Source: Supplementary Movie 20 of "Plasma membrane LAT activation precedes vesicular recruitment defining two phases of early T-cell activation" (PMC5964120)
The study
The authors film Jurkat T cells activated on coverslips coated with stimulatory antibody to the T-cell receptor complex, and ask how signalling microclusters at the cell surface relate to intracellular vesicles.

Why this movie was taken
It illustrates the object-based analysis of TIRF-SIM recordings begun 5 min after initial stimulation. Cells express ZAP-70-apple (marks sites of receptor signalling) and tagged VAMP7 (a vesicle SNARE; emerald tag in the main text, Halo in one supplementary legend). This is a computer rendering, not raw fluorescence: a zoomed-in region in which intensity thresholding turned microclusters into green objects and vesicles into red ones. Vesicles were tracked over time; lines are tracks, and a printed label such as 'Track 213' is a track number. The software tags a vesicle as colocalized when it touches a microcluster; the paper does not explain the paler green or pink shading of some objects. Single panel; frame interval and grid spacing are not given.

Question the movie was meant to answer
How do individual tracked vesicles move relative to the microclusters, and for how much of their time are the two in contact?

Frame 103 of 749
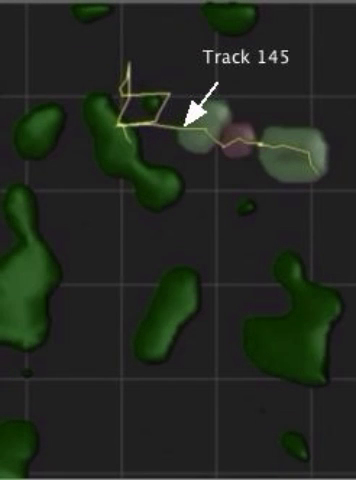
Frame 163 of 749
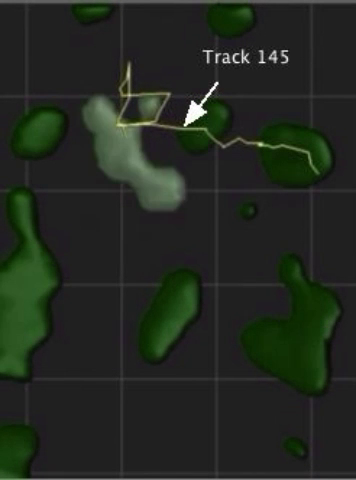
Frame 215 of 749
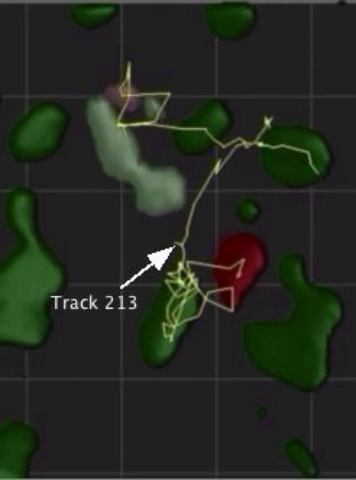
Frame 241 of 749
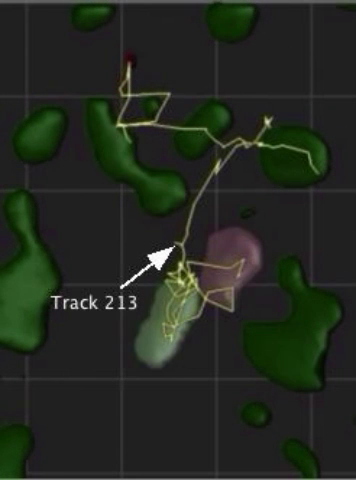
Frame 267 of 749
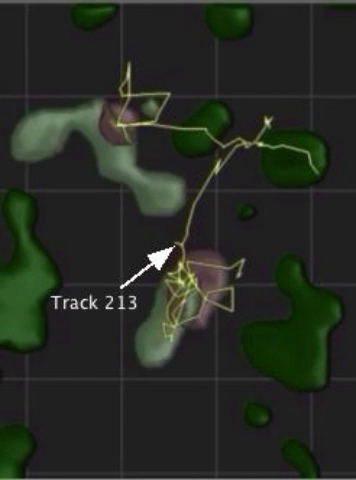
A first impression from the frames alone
Vesicles often look small or absent over ZAP-70 patches and large in gaps or at rims. Frames: Track 145 is a sliver over its first patch (41-43), is absent at 65, is large in the gap (86-107), small over the second patch (150), hidden at 163-171, large between patches at 193, and a speck on the elongated patch at 236. Other specks lie within patches at 471 and 637-642. The notes treat each loss separately as a depth change and do not connect it to position. Inference: dense cluster-associated actin or protein could hold vesicles away from the membrane and dim them in TIRF; occlusion in the rendering could produce the same pattern. Counterexamples: Track 213 stays large while overlapping its oval patch, and specks in open gaps occur at 364 and 578.

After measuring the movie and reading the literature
No sign that vesicles dim over signalling patches
One vesicle really does brighten and fade in the raw fluorescence, and the rendering hides it completely when it is faint over a patch, but across one whole cell we found no consistent dimming of vesicles over receptor-signalling patches, in a test too small to rule out a moderate effect.

The tests this idea most needs could not be run: there is no depth measurement, no actin label and no raw, unmixed channel. What could be tested was whether vesicle brightness depends on position, and only in one cell.

In the rendering the described pattern holds for one of two labelled tracks. Track 145 shows 238-532 visible pixels on its first patch, 844-1407 at that patch's edge and in the gap, 355 on the second patch, almost nothing for four data frames, then up to 1131 between patches. Yet the same vesicle later shows 877-1299 pixels on another patch, Track 213 stays large while overlapping patches, and small specks occur in open gaps.

Two processes lie behind this. First, the size change is real. I located the same region as raw fluorescence in Movie 16, and Track 145's raw brightness follows its rendered area (rank correlation 0.80 over 23 data frames, 0.60-0.77 with shifted timing). This went against my first reading, that occlusion alone explained the pattern. The timing was set by position and neighbouring frames are not independent, so the number is only a guide. Second, the solid green surface adds complete invisibility. In three data frames nothing is visible although a patch is shaded as touched and the paper's Fig. 5d marks contact; in one other, frame 51-58, the vesicle was truly not detected.

Is the fading caused by the patch? Track 145 alone would suggest it: faint over patch 1, fading over and past patch 2, bright in the next gap. But it also halves mid-gap and is as bright at patch 2's edge as anywhere. Across Movie 16, tracks that visited both places were dimmer on patches in 8 of 17, 6 of 9 and 4 of 7 cases at three thresholds, and 6 of 14, 4 of 7 and 2 of 5 with another baseline. There is no consistent sign, but the intervals would still allow roughly 40% dimming. Some results pointed the other way: at the lowest threshold on-patch spots were dimmer and missed points lay on patches more often, and an analysis without baseline also showed dimming. Those are the conditions in which green light bleeding into red makes most false spots, by the periphery control.

The source paper reports that vesicles favour and slow at clusters, and its Fig. 7 scans mostly show VAMP7 peaking on them. Actin clearances for granules are known in NK and T cells, but that concerns other vesicles. I conclude that the general rule is not supported. What remains is one vesicle's real fading, cause unknown, made to look like disappearance by the display.

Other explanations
1. Dense actin or protein at patches holds vesicles off the membrane (about 8%). For: Track 145's raw signal is faint over patch 1, fades over patch 2, and is bright in two gaps. Against: it halves inside one gap, is brightest-level at patch 2's edge, and no consistent effect is seen in Movie 16; the source's Fig. 7 line scans mostly show VAMP7 peaking on clusters (conventional TIRF, coarser). Needed tests not possible here: multi-angle or depth-resolved imaging, an actin label, raw unbled channels.
2. Pure rendering occlusion with no real change (about 7%). Against: rendered area follows raw brightness.
3. Green-to-red bleed and video compression hide faint red over bright patches in the raw movie (about 10% as the main cause of the raw pattern). For: red baseline is 69 where green is 147. Against: the vesicle is equally faint at fig. 41, when its track lies between patches.
4. Tracking joined two vesicles across the raw signal loss at fig. 40-43: cannot be excluded.

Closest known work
Nearest opened paper: the source, PMC5964120 (same data; reports vesicle contact and slowing at clusters, not dimming). PMC5835143 (opened, searched passages): actin clearances sized for granules in NK and T cells; shares the idea of a cortical barrier, but concerns lytic granules and actin. PMC3172219, PMC3172191, PMC4448150 (abstracts only): granule secretion and local actin. PMC7916135, PMC6599081 (abstracts only): LAT/VAMP7 vesicle transport. Two searches only. What is left as new: nothing established, only one vesicle's unexplained fading.

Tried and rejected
My first reading, that occlusion causes most of the shrinking: rejected by a check.
Runs that failed or were unusable: a first population script found 42,586 spots, mostly noise, and crashed; first time alignment failed until static signal was removed.
Movie 16 without baseline subtraction gave on-patch spots dimmer and smaller (peak 29-30 against 36-49 off; rank correlations of distance with peak 0.30 and area 0.61). That favours the finding, but I set it aside because bleed creates false spots on patches; the same call with baseline gave peaks 50-52 on patches against 38-43 off and a distance-peak correlation of -0.16.
Movie 21: peaks 54-74 on patches, 38-60 off, area correlation 0.23-0.48, on-patch area as low as 11; set aside because of bleed.
A check: tracks ended on patches in 32% of 38 against 23% of all points, and four tracks gave log2(on/off) 0.19, CI -0.80 to 0.61. Repeat in a check: starts and ends on patches were similar at p25 (0.43/0.44, 0.25/0.25, 0.17/0.14) and mixed with the median baseline (0.30/0.36, 0.33/0.25, 0.14/0.24).
Limits: Movie 16 covers only about the first half of Track 145 and little of Track 213; baseline subtraction removes stationary vesicles; thresholds drop very dim ones.

